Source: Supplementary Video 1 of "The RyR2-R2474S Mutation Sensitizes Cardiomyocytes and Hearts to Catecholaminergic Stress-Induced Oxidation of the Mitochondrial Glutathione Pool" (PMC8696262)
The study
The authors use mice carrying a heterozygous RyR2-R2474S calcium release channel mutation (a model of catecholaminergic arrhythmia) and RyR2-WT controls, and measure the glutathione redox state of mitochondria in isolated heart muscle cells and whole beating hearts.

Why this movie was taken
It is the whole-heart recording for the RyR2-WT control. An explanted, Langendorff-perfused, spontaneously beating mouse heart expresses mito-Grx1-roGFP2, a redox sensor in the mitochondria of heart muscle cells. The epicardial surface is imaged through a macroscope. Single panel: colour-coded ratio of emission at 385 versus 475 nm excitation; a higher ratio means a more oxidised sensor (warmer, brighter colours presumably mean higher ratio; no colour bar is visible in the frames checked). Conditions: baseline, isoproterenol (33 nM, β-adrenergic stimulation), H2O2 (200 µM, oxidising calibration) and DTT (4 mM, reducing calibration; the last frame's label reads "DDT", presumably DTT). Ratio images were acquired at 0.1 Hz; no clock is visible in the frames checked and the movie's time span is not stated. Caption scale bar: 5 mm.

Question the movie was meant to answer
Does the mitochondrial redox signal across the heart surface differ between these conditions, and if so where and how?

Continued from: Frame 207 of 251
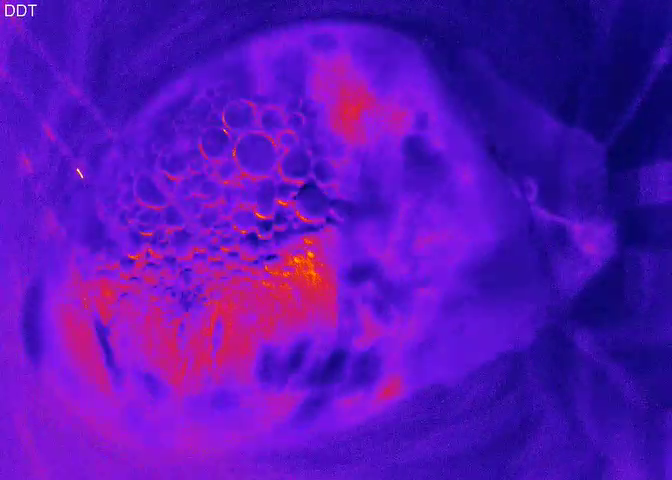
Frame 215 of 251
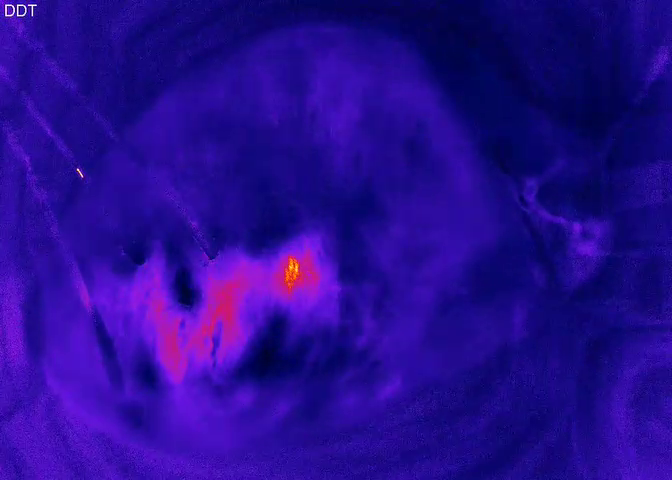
DTT reduction is now nearly complete across most of the ventricle, with the matrix glutathione pool and sensor probably approaching their reduced limit. The free wall falls well below its baseline ratio and loses most of its contrast with the bath. The bath darkens too, so part of the drop is shared background. The lagging basal patch fades steadily over the interval, which supports slower delivery or thiol exchange rather than fixed tissue optics.

The mid-to-apical block also shrinks from its edges and weakens, leaving a W-shaped island with one very high spot. That fits cardiomyocytes being reduced late, perhaps where oxidant-injured vessels perfuse poorly, so I leaned too far toward a processing artefact. One straight border still fades through muscle, and a probe appears to touch the block's edge, so optics or contact could sustain the remaining spot.

The bubble-like rings vanish within two frames and the muscle beneath is low, confirming that they were not a redox pattern.

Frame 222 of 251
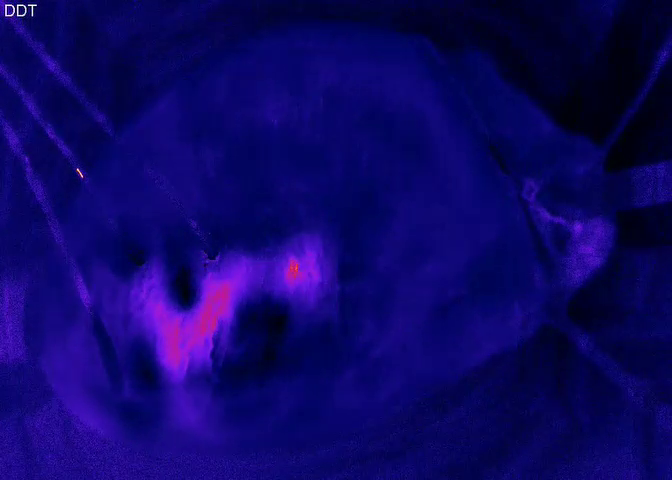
The ventricular mitochondria settle toward the reduced end of the sensor's range, as DTT probably converts the last oxidised glutathione and roGFP2 faster than residual peroxide can re-oxidise them. The free wall falls slowly and evenly, with no rebound, and is now almost featureless. The sensor-free bath around the base instead drops in one step between frames 216 and 217, with no matching step in the muscle, so shared background explains less of the ventricular decline than I suggested.

The late mid-to-apical island keeps fading: its hottest spot shrinks frame by frame and the band linking it to the V-shaped remainder weakens. Slow DTT delivery to poorly perfused cardiomyocytes would fit, although its fixed shape and persistent straight border leave optics or contact possible.

A small patch at the base, probably atrial or vessel tissue, barely changes, so not all tissue there was reduced early; autofluorescence or weak sensor signal could hold its ratio up.

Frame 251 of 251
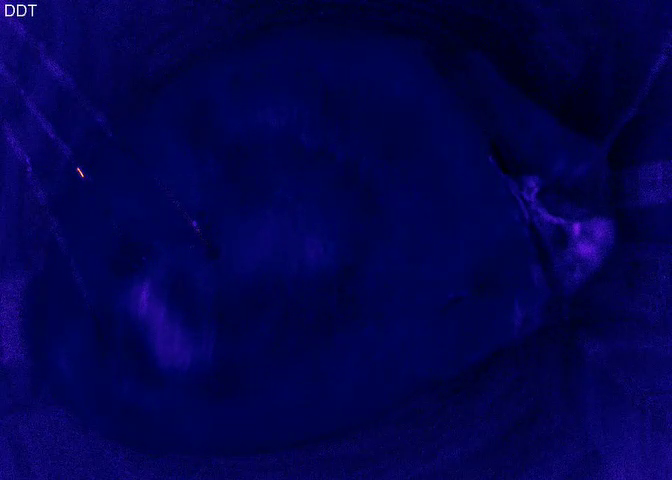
DTT finishes reducing the last oxidised ventricular muscle, so matrix glutathione and roGFP2 probably now sit near their reduced limit almost everywhere. Most of the free wall flattens by about frame 237 and barely changes afterwards, ending at about the level of the sensor-free bath: below the bath beside the outer wall, slightly above that near the base. The mid-to-apical island fades in order: its hot spot and linking band go first, then the basal arm of the V, leaving a faint apical streak. Its fall is fast until about frame 237, then slows, as expected if DTT reaches poorly perfused cardiomyocytes late and the remaining oxidised thiols run out. This makes fixed optics a weaker explanation than I allowed, although a faint straight border remains.

The patch at the base nearly holds its ratio, which favours autofluorescence or weak sensor signal over slow reduction.

The calibrations show that the ventricle lay about halfway between these limits at baseline and about seven-tenths of the way up under isoproterenol on the displayed scale, so the isoproterenol plateau was not full oxidation. Displayed ratio need not be proportional to the oxidised fraction. The isoproterenol rise remains suggestive, with no clear added effect at 100 nM.

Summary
In each cardiomyocyte, β-adrenergic drive raises RyR2-dependent Ca2+ cycling and mitochondrial work. Matrix glutathione then reflects the balance between H2O2 production and NADPH-driven recovery, which Grx1-roGFP2 reports. At baseline (to about frame 36) the ventricle held an intermediate, patchy ratio, interrupted by excursions shared with the sensor-free bath (frame 4, and frames 34 to 39). The 30 nM isoproterenol label appeared at frame 37; the free wall rose between about frames 49 and 58, most in the low mid-wall, then stayed level. At 100 nM (from frame 85) no further step followed. Brief jumps at frames 99, 101, 105, 106, 110 and 119 are not responses: their pictures match images about 45 frames later, most from the H2O2 stage, and several are joined to the current image at a straight edge. The H2O2 label came at frame 133; oxidation quickened at about frame 145, swept nearly the whole ventricle at 149 and reached a plateau by about 156. Under DTT (label at frame 169) the plateau lasted until about frame 194, fell steeply between 200 and 204, and was nearly flat by 237. At one 10-second ratio image per frame the movie would span about 42 minutes, but this is unconfirmed.

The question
Partly answered. The calibrations differ clearly: most of the ventricle is strongly oxidised in H2O2 (frame 155) and falls far below baseline in DTT (frame 251), although the bath moves the same way by smaller amounts. On the displayed scale the ventricle lay about halfway between these limits at baseline and about seven-tenths of the way up under isoproterenol. Isoproterenol probably causes this delayed, lasting oxidation (frames 58 to 98 against 5 to 48), largest in mid-wall muscle that began low. In isolated mouse heart cells, 30 nM isoproterenol with faster pacing mildly oxidised the NAD(P)H pool (PMC7399685), which fits. Movement, coronary flow and autofluorescence still make the cause uncertain, and 100 nM adds no secure effect once the misplaced images are set aside. Small regional differences are hard to separate from optics. One WT heart shows neither variability nor the effect of RyR2-R2474S.

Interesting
First, H2O2 acts late and then fast: the free wall only continues a slow drift for about twelve frames, then oxidises across nearly the whole ventricle (frames 145 to 156). Peroxidase and NADPH capacity may be exhausted, though delayed delivery is equally plausible. Confidence is high for the delay relative to the label, low for the cause; graded H2O2 with NAD(P)H imaging and a perfused tracer dye would separate them.

Second, mid-to-apical muscle lags twice: parts oxidise last under H2O2 (frames 149 to 156), and an island there stays high after surrounding muscle is reduced by DTT (frames 207 to 237). Lagging in both directions fits slow delivery through poorly perfused vessels, but a fixed straight border and surface bubbles leave image or optical causes possible. Confidence is moderate that the delay is real, low for the cause; perfusion mapping and sensor-free hearts would help.

Third, the ventricle looks fuller and its atrial border bulges under H2O2 (frame 155), and motion fringes on the instruments fade while probable oxygen bubbles gather on the surface. Oxidant-induced oedema, diastolic failure or contracture could follow RyR2 or myofilament oxidation, but rotation could mimic the shape change. Confidence is low; left-ventricular pressure, ECG and fast imaging during H2O2 would test it.

